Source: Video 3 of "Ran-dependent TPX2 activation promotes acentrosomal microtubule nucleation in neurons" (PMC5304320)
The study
The authors use cultured mouse neurons to ask where new microtubules form, and whether the microtubule-associated protein TPX2 and the GTPase Ran are involved. One test applies importazole, a compound that interferes with the binding of RanGTP to importin-β.

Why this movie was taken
It is the DMSO (solvent) control for the importazole test. The frames say only "Before" and "After"; the treatment is identified from the file order and video legend. Dissociated cortical neurons from E18 C57BL/6 mice express EB3-mCherry (shown in grey), which binds growing microtubule plus ends and appears as moving comets. They were filmed after 4 days in culture, 60x objective, 561 nm laser, on a microscope with a TIRF illuminator. Single panel: a "Before" recording, then an "After" recording of the same field. Each lasts 2 min, with images acquired every 0.5 s; the After clock ends at 0:01:59 and appears to restart for that part. The gap between the recordings is not given. Scale bar 10 µm.

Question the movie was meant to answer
How do the number, speed and persistence of EB3 comets at the base, middle and tip of neurites compare before and after adding DMSO?

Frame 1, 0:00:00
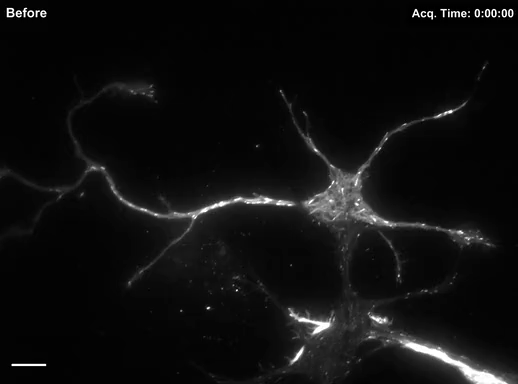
The cortical neuron in the middle of the field is actively growing microtubules throughout its cell body and neurites. EB3-mCherry binds the recently added, GTP-cap-related tubulin at growing plus ends, so each comet marks a polymerising end and fades when growth stops. New comets can come from fresh nucleation or from rescue of existing microtubules. In other systems, RanGTP releases TPX2 from importins so that it can promote nucleation, and importazole interferes with that RanGTP–importin-β step. This field will receive only DMSO, so it tests whether solvent, handling and repeated illumination alone alter comet number, speed or persistence at neurite base, middle and tip.

Now, before treatment, short EB3 streaks point in many directions in the soma, but align with the shaft in the neurites, where microtubules are bundled lengthwise. One long, branched process is probably the axon; the shorter ones are probably immature dendrites. Comets reach the splayed tips of several neurites, probably growth cones, so plus ends are growing far from the soma. The dark gap at the long process's base probably reflects membrane lifting out of the TIRF field. Continuous, intense labelling in processes near the neighbouring cell may be bundled microtubules or EB3 overexpression coating the lattice. One frame cannot give comet direction or speed.

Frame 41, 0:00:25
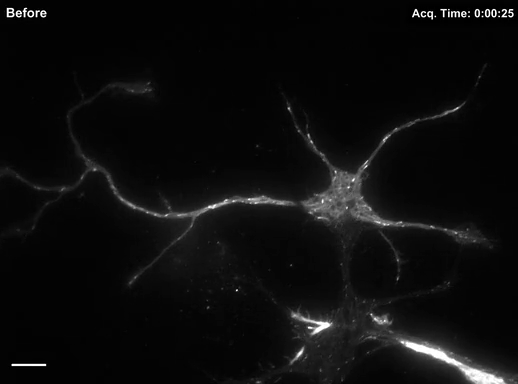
The neuron keeps extending its microtubules at their plus ends while its shape stays the same. Most EB3 comets in the neurites can be followed from image to image. They run away from the soma at about 0.15 µm/s, many for more than 20 s, so over this interval a typical end advances about 3 µm while others stop and new ones appear. In the long process nearly all run outward, the uniform plus-end-out pattern expected of an axon. Near the tip of the right-hand neurite, a few run back toward the soma, so that array is mixed, as reported for early neurites of rat hippocampal neurons (PMC12718633). Where a comet first appears, nucleation and rescue still look the same. The neurites do not clearly extend, as expected if this growth mainly renews the existing array.

EB3-mCherry dims across the soma, neurites and most isolated stationary spots, which points to photobleaching. Comets in the soma and at the splayed neurite tips also look shorter and fainter. Slower growth shortens EB comets in other systems, but here bleaching alone could hide their tails. It could also lower comet counts and apparent persistence before any DMSO is added.

The intense processes of the neighbouring cell barely rearrange, which favours EB3 on stable bundles or lattice over individual growing ends.

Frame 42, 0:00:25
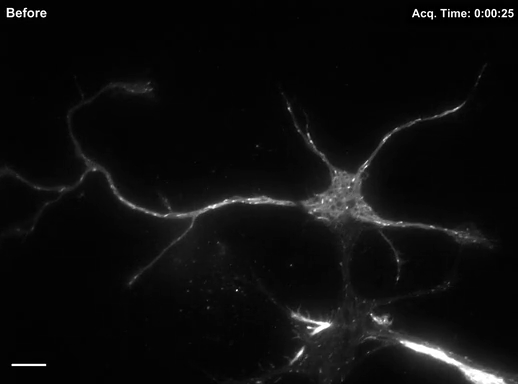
The neuron's growing microtubule ends hardly advance over this interval, which lasts less than a second because both frames carry the same clock reading. The same EB3 comets persist in the soma, at the neurite bases and near the tip of the short curved neurite, with no clear displacement. That does not mean growth has paused: at the rate seen over the previous 25 s, about 0.15 µm/s, successive images would move a comet by only about 0.1 µm, less than its own length. Such small steps are what allow each comet to be matched from one image to the next; direction, speed and persistence come from joining many of them, not from this pair.

The small, round dark areas in the soma also hold their positions. They are probably organelles or vesicles that exclude the diffuse cytosolic EB3-mCherry around the comets.

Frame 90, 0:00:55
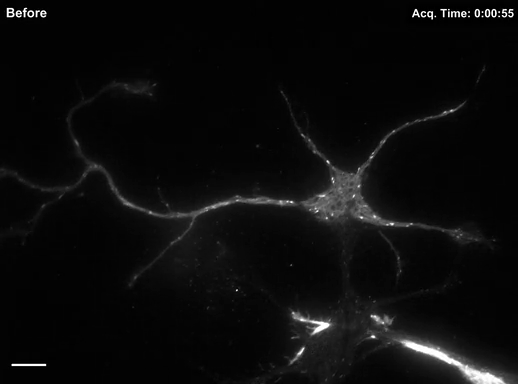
The neuron keeps driving plus ends outward along its neurites without remodelling its arbor, but they grow more slowly than at first, at about 0.12 µm/s instead of 0.15. The same slowing appears in the axon-like process and the shorter neurites, so it is a cell-wide drift, perhaps from illumination or handling, before any DMSO.

Near the base of the probable axon, elongated EB3 comets gather at the adjoining soma edge around 40–45 s. By 50–55 s, compact comets lie some 4–7 µm along the proximal shaft. They can hardly be the same ends: at this speed, the group at the soma edge would have advanced only 1–2 µm and would still be in the dim stretch at the axon base. The shaft comets had either already passed unseen through that stretch or started inside the shaft.

The fine side branch of the forked upper neurite loses its strong comets but remains faintly visible, so microtubule growth there is probably intermittent. Elsewhere, comets still occupy neurite bases, shafts and tips.

Diffuse signal and comets dim further, supporting bleaching as a baseline drift. The neighbour's processes stay near saturation, which could hide both bleaching and moving comets, so my earlier case for stable bundles there is weaker.

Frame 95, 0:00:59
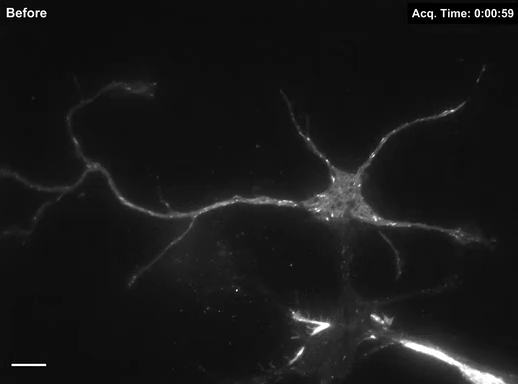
The neuron's growing plus ends mostly persist over these four seconds, while a few positions turn over. EB3 comets along the soma's lower edge and at the bases of the upper neurites stay recognisable, so these microtubules keep polymerising. At the current speed, near 0.1 µm/s, they would advance only about 0.4 µm, consistent with the small displacements here.

The right-hand neurite changes more. Compact comets in its proximal shaft lose contrast, while one nearer the soma becomes prominent. Some ends may have paused or undergone catastrophe while another grew, but movement out of the TIRF field would look similar.

At the base of the probable axon, the comets in the proximal shaft stay clustered and creep outward by no more than their own length, as slow growth would predict.

The whole image darkens and then lifts in a single step that also stretches the contrast. That is a change in how the movie is displayed, not in the cell, so brightness cannot measure bleaching over this interval. The arbor itself is unchanged.

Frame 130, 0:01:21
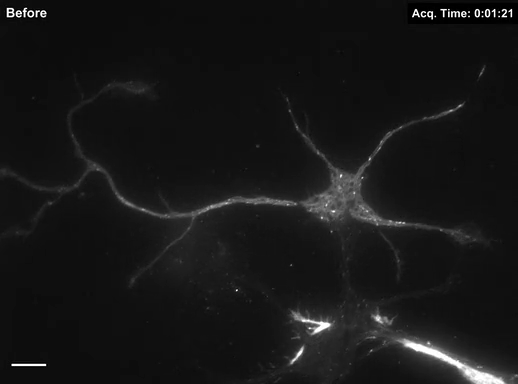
The neuron continues to feed growing plus ends outward over these 22 seconds while its arbor stays fixed. The dense EB3 comets along the soma's lower edge give way to fewer, more scattered ones, so that local burst of polymerisation has probably ended through pausing or catastrophe, or the ends grew out of the TIRF field.

At the base of the right-hand neurite, individual comets travel outward from the soma's flank through the widening funnel and toward the shaft, at just under 0.1 µm/s. Plus ends therefore do enter this neurite from the soma, although other comets first become visible within the shaft, where rescue or nucleation could start them.

Near the curled tip of the probable axon, weak comets still advance a few micrometres against a diffuse glow, and a stronger one runs outward in the shaft behind it. The upper-right neurite also has a bright distal comet. Polymerisation therefore continues far from the soma, but bleaching or slight defocus makes the weakest comets hard to count. Any fall in tip counts so far precedes DMSO.

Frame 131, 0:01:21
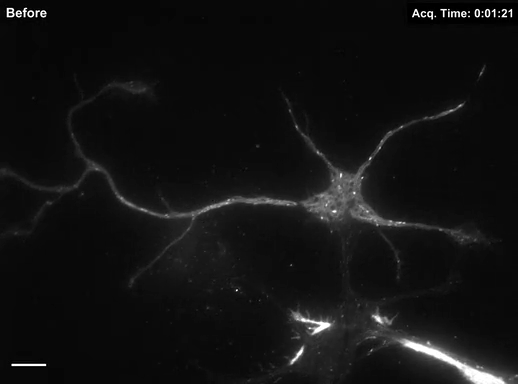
The neuron's microtubule array is essentially unchanged over this interval of less than a second. The same EB3 comets remain in the soma, in the short row at the base of the right-hand neurite and at the far end of the upper-right neurite, with no clear displacement. Their persistence supports real EB3 accumulations rather than single-image noise. At the current growth rate, an end would advance by less than 0.1 µm, so this step cannot distinguish slow growth from a pause.

Fine texture and small spots are slightly clearer in one splayed tip of the probable axon, while the diffuse background is a little darker. The whole field gains contrast in the same step, so this is a display change rather than new polymerisation. Weak growing ends at the tips can evidently drop below visibility with small changes in contrast, so tip counts are the least secure part of this baseline.

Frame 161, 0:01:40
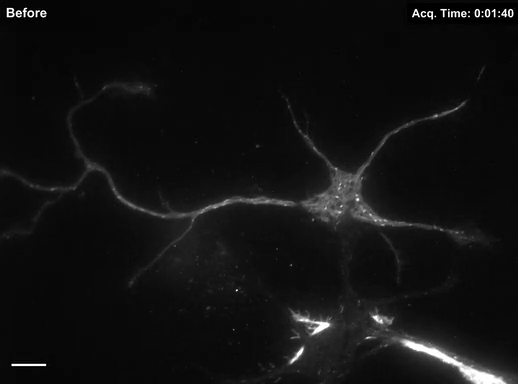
The neuron keeps its plus ends growing slowly outward, without adding visible length to its neurites. Many prominent EB3 comets in the soma are replaced by smaller, scattered ones. At the soma margin above the right-hand neurite, two neighbouring comets close up and overlap around 1:34–1:37, making one bright accumulation, then separate again by 1:40. The pair creeps along the margin at under 0.1 µm/s, the pace of other ends at this stage, so it is probably two slowly growing plus ends that pass close together; the brightness does not mark a nucleation site.

Below it, comets line up in the widening base of the right-hand neurite by 1:40, where soma microtubules funnel into the shaft. They advance outward, so plus ends are still entering this neurite from the soma. At the base of the probable axon, a comet is prominent at 1:27 but lost by 1:34, so growth there looks episodic.

The far comet of the upper-right neurite fades to a thin trace. Catastrophe, bleaching or slight defocus could each explain that, again before DMSO.

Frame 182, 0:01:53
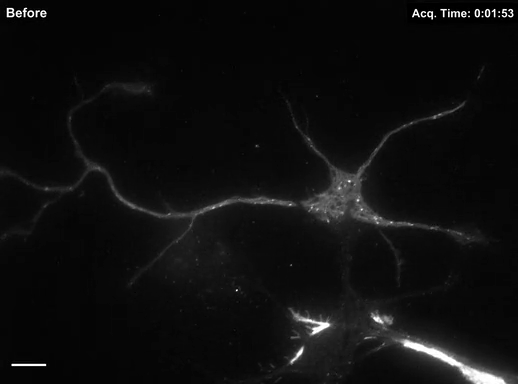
The neuron keeps starting and stopping plus-end growth, and growth returns to places that had seemed quiet. At the soma margin above the right-hand neurite, the two close comets overlap again around 1:43–1:44 and then separate, while the brighter one edges a little farther along the margin. The repeated brightening is therefore best explained by two slow ends passing in and out of overlap, not by a new burst from a fixed site.

In the short curved neurite, a comet in its distal half brightens around 1:46–1:49 and then weakens, having advanced about 0.7 µm toward the tip since 1:40. That end is growing slowly rather than paused. A faint veil of membrane also spreads from the side of this neurite, so local protrusion has begun before DMSO.

Distinct comets reappear at the base of the probable axon by 1:53, and one moves outward in the distal shaft of the upper-right neurite. Bleaching has therefore not erased the signal there. Apart from the small veil, the arbor is unchanged.

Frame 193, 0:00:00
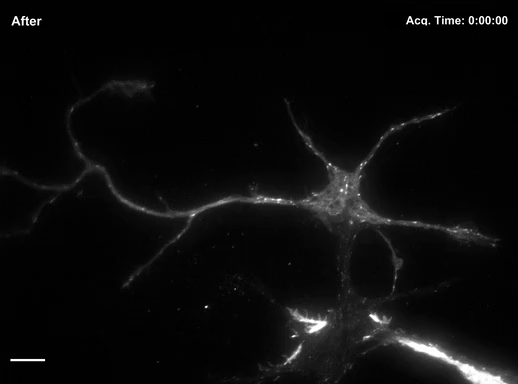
The neuron still grows microtubules from soma to neurite tips after DMSO, so the solvent has not stopped polymerisation. EB3 comets fill the proximal part of the probable axon and stand out in the other neurites, including the splayed right-hand tip. In the last seconds before treatment, most comets had simply persisted, so these differences arose during the unrecorded gap.

The arbor has changed modestly. The short curved neurite reaches farther and carries a swelling where a faint veil was spreading before treatment, and a small protrusion appears on the proximal axon. This probably reflects ordinary growth-cone and membrane activity. The right-hand tip is brighter but not clearly longer. The upper-right neurite loses its faint distal extension through retraction or lifting. A bright spot now stands near the centre of the soma, where only a weaker one was seen before.

The sharper comets need not mean more nucleation. The background drops partly because the display scale changes, the dim stretch at the axon base has partly filled in and membrane shows below the soma, so focus or TIRF depth probably changed; unbleached EB3-mCherry may also have replenished the signal. One image cannot show speed or persistence.

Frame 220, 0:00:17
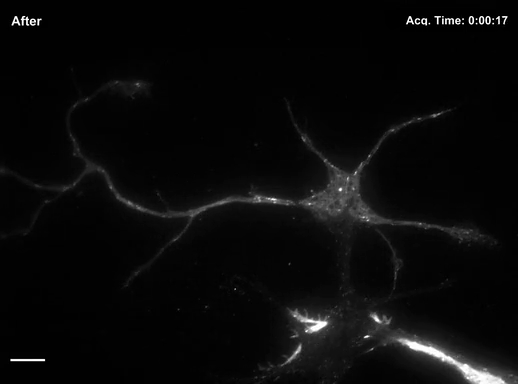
The neuron keeps growing microtubules in DMSO, but its detectable plus ends thin out over these 17 seconds. EB3 comets dim along the shafts and in the right-hand tip, and the row below the swelling of the short curved neurite becomes fainter. Diffuse EB3 in the soma and most, though not all, stationary spots outside the cell fade too, so renewed photobleaching probably explains much of this, as it did before treatment. Comet counts from early and late in a recording are therefore not equivalent.

Comets advance outward in the proximal axon and the upper-right neurite, and streaks where the soma funnels into the right-hand neurite move toward its shaft. They travel at about 0.1 µm/s, the pace reached by the end of the recording before treatment, so DMSO has not obviously changed growth speed.

One bright spot in the soma, present since the first image, stays almost in place while nearby comets change. A growing end would have moved nearly 2 µm, so this is probably EB3 at a fixed structure, perhaps the centrosome or an aggregate. No comets can be traced radiating from it, so it does not demonstrate nucleation.

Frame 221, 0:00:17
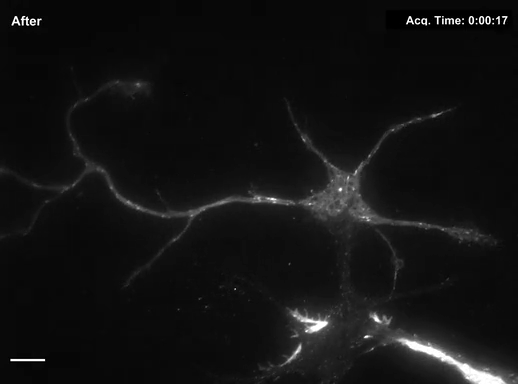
The neuron's growing microtubule ends show no resolvable advance in DMSO over this interval, which is less than a second. The same EB3 comets remain in the proximal axon, in the distal upper-right neurite and where the soma funnels into the right-hand neurite. As in the earlier pairs of successive images, this cannot distinguish slow growth from a pause. The bright soma spot also stays put, but so do its neighbours, so this pair adds nothing to the case for a fixed structure.

Fine EB3 texture becomes clearer around the dark, probably organelle-filled areas of the soma and along the shafts. The background lifts and faint spots outside the cell emerge in the same step, so the display scaling changed, rather than new ends starting to grow. The scaling had been constant over the preceding 17 seconds, so the thinning of comets I described there was a real loss of signal, probably mostly bleaching; it should still not be read as a DMSO effect, since the same loss occurred before treatment.

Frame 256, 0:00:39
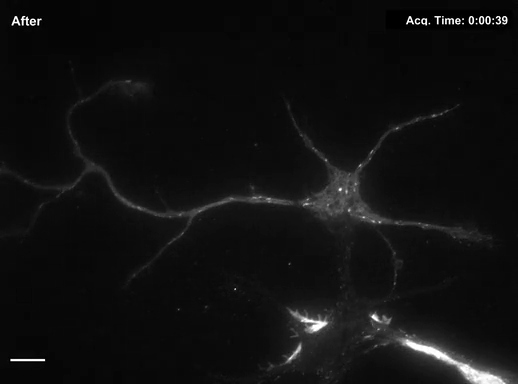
The neuron keeps its plus ends growing in DMSO, with the balance of visible growth shifting between compartments while the arbor holds its shape. In the proximal axon, the strong EB3 comets seen until about 25 s give way to smaller, dimmer ones that still creep outward at 0.1 µm/s or less. At the soma–neurite funnel on the right, comets line up along the soma margin by 39 s and advance in file toward the shaft, so plus ends are entering this neurite from the soma. Since growth remains clear there, the axonal decline is probably partly a local lull, with bleaching adding to it. Below the swelling of the short curved neurite, a continuous streak becomes a few separate spots, suggesting that fewer ends are growing there.

The bright soma spot stays fixed for the full 22 seconds, which strengthens the case for a stationary structure. One comet nearby moves toward its level from deeper in the soma and slows about 2 µm to its side by 39 s. That end approaches rather than leaves, so nothing here marks the spot as a nucleation centre; it could be the centrosome or an EB3 aggregate.

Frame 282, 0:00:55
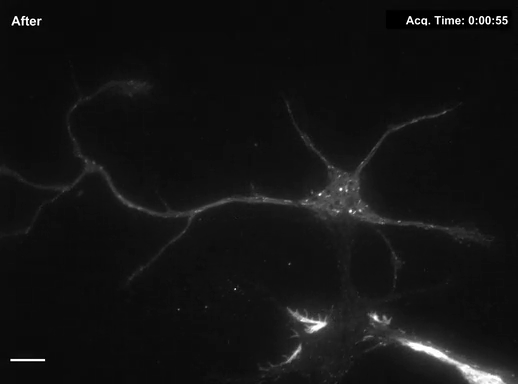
The neuron keeps growing microtubules in DMSO, but the clearest EB3 signal is now in the soma rather than the shafts. EB3 along the soma–neurite funnel on the right thins from a row to isolated spots as the leading ends move on into the shaft, and the proximal axon loses most of its distinct comets. A few spots remain at the distal axon branch point and in the short curved neurite. The dark, organelle-like areas of the soma stand out more, so a small focus shift toward the soma could contribute alongside bleaching and real lulls.

Two bright spots at the lower soma margin strengthen around 47 s and stay nearly in place until 55 s, when a growing end would have moved nearly 1 µm. The fixed central spot persists too, and the comet that stopped beside it has become a near-stationary companion, only slightly dimmer by 55 s. Several such sites weaken my centrosome suggestion and favour EB3 accumulations or slow, paused ends. None shows comets emerging from it, so nucleation is not demonstrated. The arbor holds its shape.

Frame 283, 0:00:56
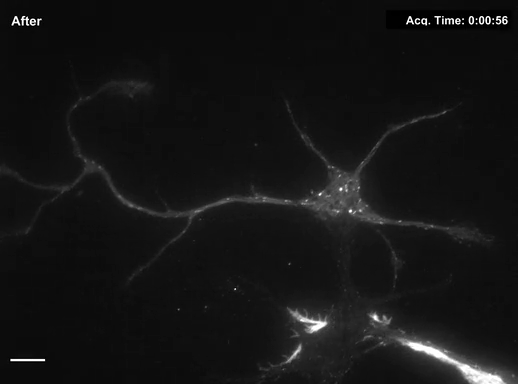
The neuron's growing microtubule ends hold their pattern in DMSO over this roughly one-second step, as in the earlier half-second pairs. The same EB3 accumulations remain in the soma, the proximal axon, the right-hand neurite and below the swelling of the short curved neurite. The compact comet in the proximal right-hand shaft may edge toward the tip, but by no more than a few tenths of a micrometre. That would fit the growth rates given earlier, yet is too close to the resolution limit to establish direction.

The brightest spots at the centre and lower margin of the soma stay in place, but a step this short cannot separate paused ends from EB3 on fixed structures. The slight dimming of one lower-margin spot is no more than frame-to-frame flicker. Comets near the axon base also persist, so the proximal axon still has some plus-end growth despite its recent decline.

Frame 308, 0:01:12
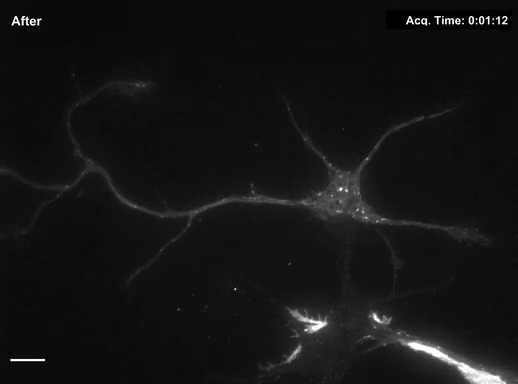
The neuron ends some long-lived EB3 accumulations and resumes clear growth at the base of the right-hand neurite, still in DMSO. The two bright spots at the lower soma margin persist to about 1:04 and weaken by 1:07; one is no longer distinct by 1:12 and the other is much dimmer. A bright lifetime of roughly 20–30 seconds favours slow or paused ends that later lost their EB3, although movement out of the TIRF field, or a fixed site whose EB3 varies, is possible. The central soma spot and its companion about 2 µm away both persist through the whole interval, so they remain the better candidates for fixed structures.

By 1:12, short comets line up again in the right-hand funnel, and at least one is advancing outward there, while the shaft beyond has few. The axon's far curled tip also shows distinct spots, so plus ends probably still grow there despite bleaching.

In the neighbouring cell, small spots beside the bright bundle stand out at 1:04–1:07 and then weaken, so some of its EB3 is dynamic, not only lattice-bound.

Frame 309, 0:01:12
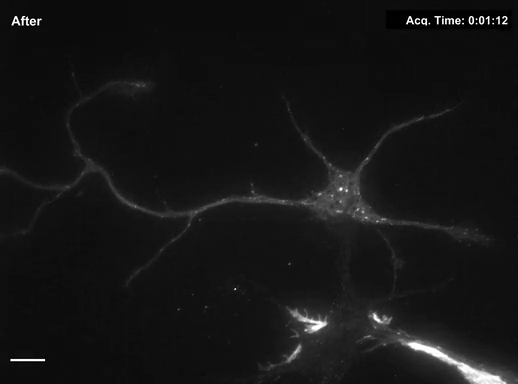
The neuron's growing microtubule ends keep the same arrangement in DMSO, as expected over less than a second. The short row of EB3 comets in the funnel of the right-hand neurite recurs spot for spot, so the regrowth I described there rests on real EB3 accumulations rather than single-image noise. Whether those ends are entering the shaft or started locally still cannot be read. The central soma spot and its companion also stay put, but so do the moving-comet candidates around them, so this adds nothing to the case for a fixed structure.

At the axon's far curled tip, the spots I called distinct soften while the fine texture of the other shafts blurs and the background lifts slightly. That is probably a change in contrast or compression rather than ends stopping together, so growth at that tip is less secure than I suggested.

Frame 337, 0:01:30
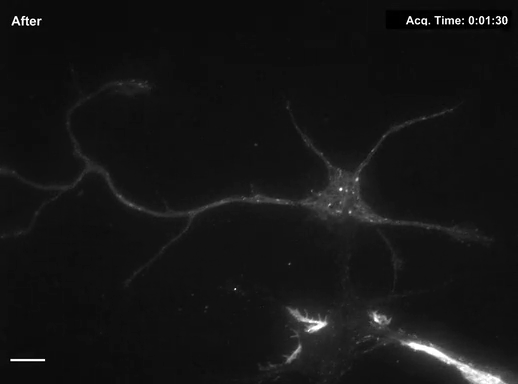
The neuron keeps shifting where its plus ends grow, and the burst at the base of the right-hand neurite subsides while growth appears elsewhere. The row of EB3 comets in that funnel is still clear at 1:15, then thins to a few weak spots by 1:24–1:30. Some of these ends move on outward, while one runs back toward the soma at just under 0.1 µm/s, so microtubules of both orientations meet in this base. A spot in the upper soma strengthens around 1:15–1:21 and is nearly gone by 1:30.

From about 1:26, a compact, bright EB3 spot runs up the soma margin toward the upper-right neurite, covering more than 2 µm in 4 s. That is several times faster than the comets around it, so it may be an EB3-bearing particle or a sliding microtubule rather than one end growing.

The central soma spot stays fixed and bright; its companion dims from about 1:25 but remains visible in place. At the lower soma margin, a spot lights up again at the very place where one faded at 1:07, which favours a fixed site over a chance paused end. Distinct spots return at the axon's curled tip, which makes continued distal growth in DMSO more credible despite bleaching. The arbor is unchanged.

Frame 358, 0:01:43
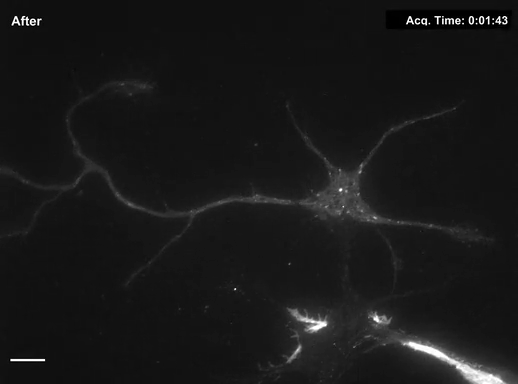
The neuron sends a bright, fast EB3 spot from the soma margin into the base of the upper-right neurite in DMSO, while growth elsewhere in the soma wanes. The spot already moving at 1:30 continues outward, about 4 µm in all over 10 s, slows, and fades as it reaches the base around 1:36. Its average of 0.4 µm/s is some four times the pace of ordinary comets here, so a transported EB3-bearing particle or a sliding microtubule is as likely as one rapidly growing end. Two ordinary comets already lie ahead of it in the base and close together into an elongated streak by 1:36–1:39. One end farther along this neurite moves back toward the soma meanwhile, so its array is not uniformly plus-end-out. By 1:43 a few weaker spots remain.

Two compact spots in the lower soma stay put through 1:36, then fade by 1:43. One occupies exactly the place that was bright earlier in this recording, so EB3 there comes and goes at a fixed site, or a fixed object moves in and out of focus. The central spot outlasts them again. Short comets return to the right-hand funnel, and the arbor is unchanged.

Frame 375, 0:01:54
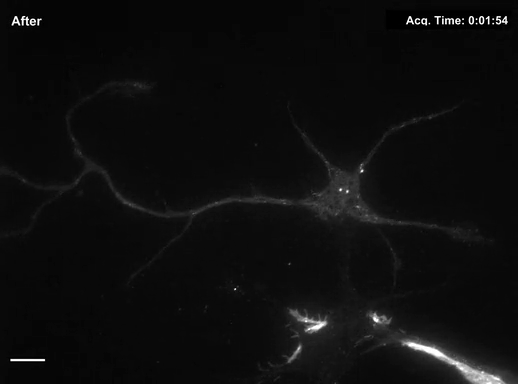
The neuron concentrates its visible EB3 into a few nearly stationary sites, while the finer comets across the soma thin out. At the base of the upper-right neurite, a new compact spot brightens by 1:47 and holds its place until 1:54, with a weaker spot just beyond it. A growing end would have advanced about 0.7 µm, so a slow or stalled end, or EB3 held at a fixed site, fits better. It lies where the fast spot faded at about 1:36, so that object may have stopped at the neurite's entrance, although it was lost from view in between.

The companion about 2 µm from the central soma spot, which had stayed dim, strengthens by 1:49. Its persistence in one place suggests a lasting local site, perhaps pericentrosomal, though an aggregate moving in and out of focus remains possible and no comets visibly leave it. A pair near the right-hand funnel lasts from 1:47 to 1:52, then fades; one of the two sits where a spot was bright around 0:50–1:12, another site that lights up repeatedly.

Faint comets still creep outward in the short curved neurite, so some growth continues in DMSO. Bleaching may hide the weakest, and the arbor is unchanged.

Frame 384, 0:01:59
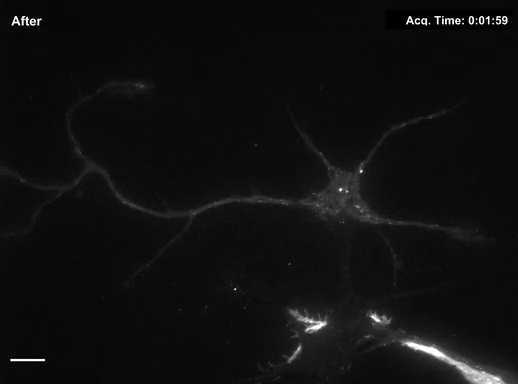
The neuron ends the DMSO recording with plus-end growth still scattered through its arbor, while one of its brightest EB3 sites dims. The companion of the central soma spot fades from 1:54 but is still visible at 1:59, and the central spot stays bright and fixed as it has throughout. At the base of the upper-right neurite, the compact spot has now stayed within about half a micrometre for roughly 14 seconds, when a growing end would have moved over 1 µm, and the weaker spot beyond it is gone. That supports a stalled end or EB3 held at a fixed site.

Small comets persist in the right-hand funnel and the proximal axon, and one spot sharpens at the axon's curled tip, so distal growth probably continues. The arbor is unchanged.

Across both recordings, the clearest change comes before treatment: outward comets slow from about 0.15 to 0.09 µm/s while signal bleaches. The last 40 s before DMSO and the first 40 s after it, at similar brightness, have much the same number, speed and outward bias of comets. DMSO therefore neither stops growth nor visibly alters it in this neuron; the later thinning accompanies further bleaching.

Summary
The neuron keeps its microtubule array in turnover: tubulin adds at plus ends, EB3-mCherry marks each growing end, and comets fade when growth stops. Comets point many ways in the soma but run along the neurite shafts, nearly all outward; a few run inward, mainly in the distal right-hand neurite. Many can be followed for 20 s or more. During Before, outward speed falls from about 0.15 to 0.09 µm/s while soma and stationary spots dim, so growth slows and the label bleaches before any DMSO.

After DMSO, at 0:00, comets are again clear from proximal axon to tips and move outward at about 0.1 µm/s. Signal thins by 0:17 and the axon quietens by 0:39, while plus ends keep entering the right-hand neurite from the soma. By 1:59 small comets remain, but bright, nearly stationary EB3 sites dominate. Within each recording the arbor stays essentially constant; modest shape changes appear across the unrecorded gap. Neither fresh nucleation nor rescue can be identified as the source of any comet.

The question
For this one neuron, largely yes. Early and late parts of a recording are not equivalent because of slowing and bleaching, so the fairest comparison is the last 40 s of Before with the first 40 s of After, at similar brightness. Moving comets followed there number 14 and 12 at neurite bases, 31 and 30 in shafts, and 11 and 8 at tips; median speed is about 0.08 and 0.07 µm/s, and outward comets last a median of about 20 s in both recordings. No DMSO effect stands out. Speeds near 0.08 µm/s are also reported for EB3 in cultured adult retinal neurons (PMC12876149). Later in After, fewer moving comets are detected, but bleaching limits that count, and tip numbers are small. Equivalence needs many neurons.

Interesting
1. Growth slows by roughly 40% during the two minutes before treatment, in the axon and in shorter neurites alike. The Before recording of the paired importazole movie slows too, so illumination, cooling or handling is a likely cause, not DMSO. Confidence is high in the slowing, low in its cause. Varying laser exposure and temperature without any compound would separate them.

2. A central soma spot stays bright and nearly fixed from After 0:00 to 1:59. A comet approaches and stops about 2 µm away by 0:39, then stays as a companion of varying brightness. Two sites at the lower soma margin fade and relight in the same places (about 0:40–1:12, again 1:25–1:38 and 1:47–1:52). These could be pericentrosomal or other fixed sites, or EB3 aggregates; no comets are seen leaving them. Confidence is high that they are stationary, low in their identity. Centrin or γ-tubulin co-labelling, then comet tracking after nocodazole washout, would test whether they nucleate microtubules.

3. At After 1:30–1:36, a bright EB3 spot runs from the soma margin to the base of the upper-right neurite at about 0.4 µm/s, four times the usual speed; a stationary spot appears there at about 1:46. A transported particle or a sliding microtubule would explain it better than ordinary growth. Confidence is high in the movement, low in its nature. Imaging EB3 with labelled tubulin would distinguish these.

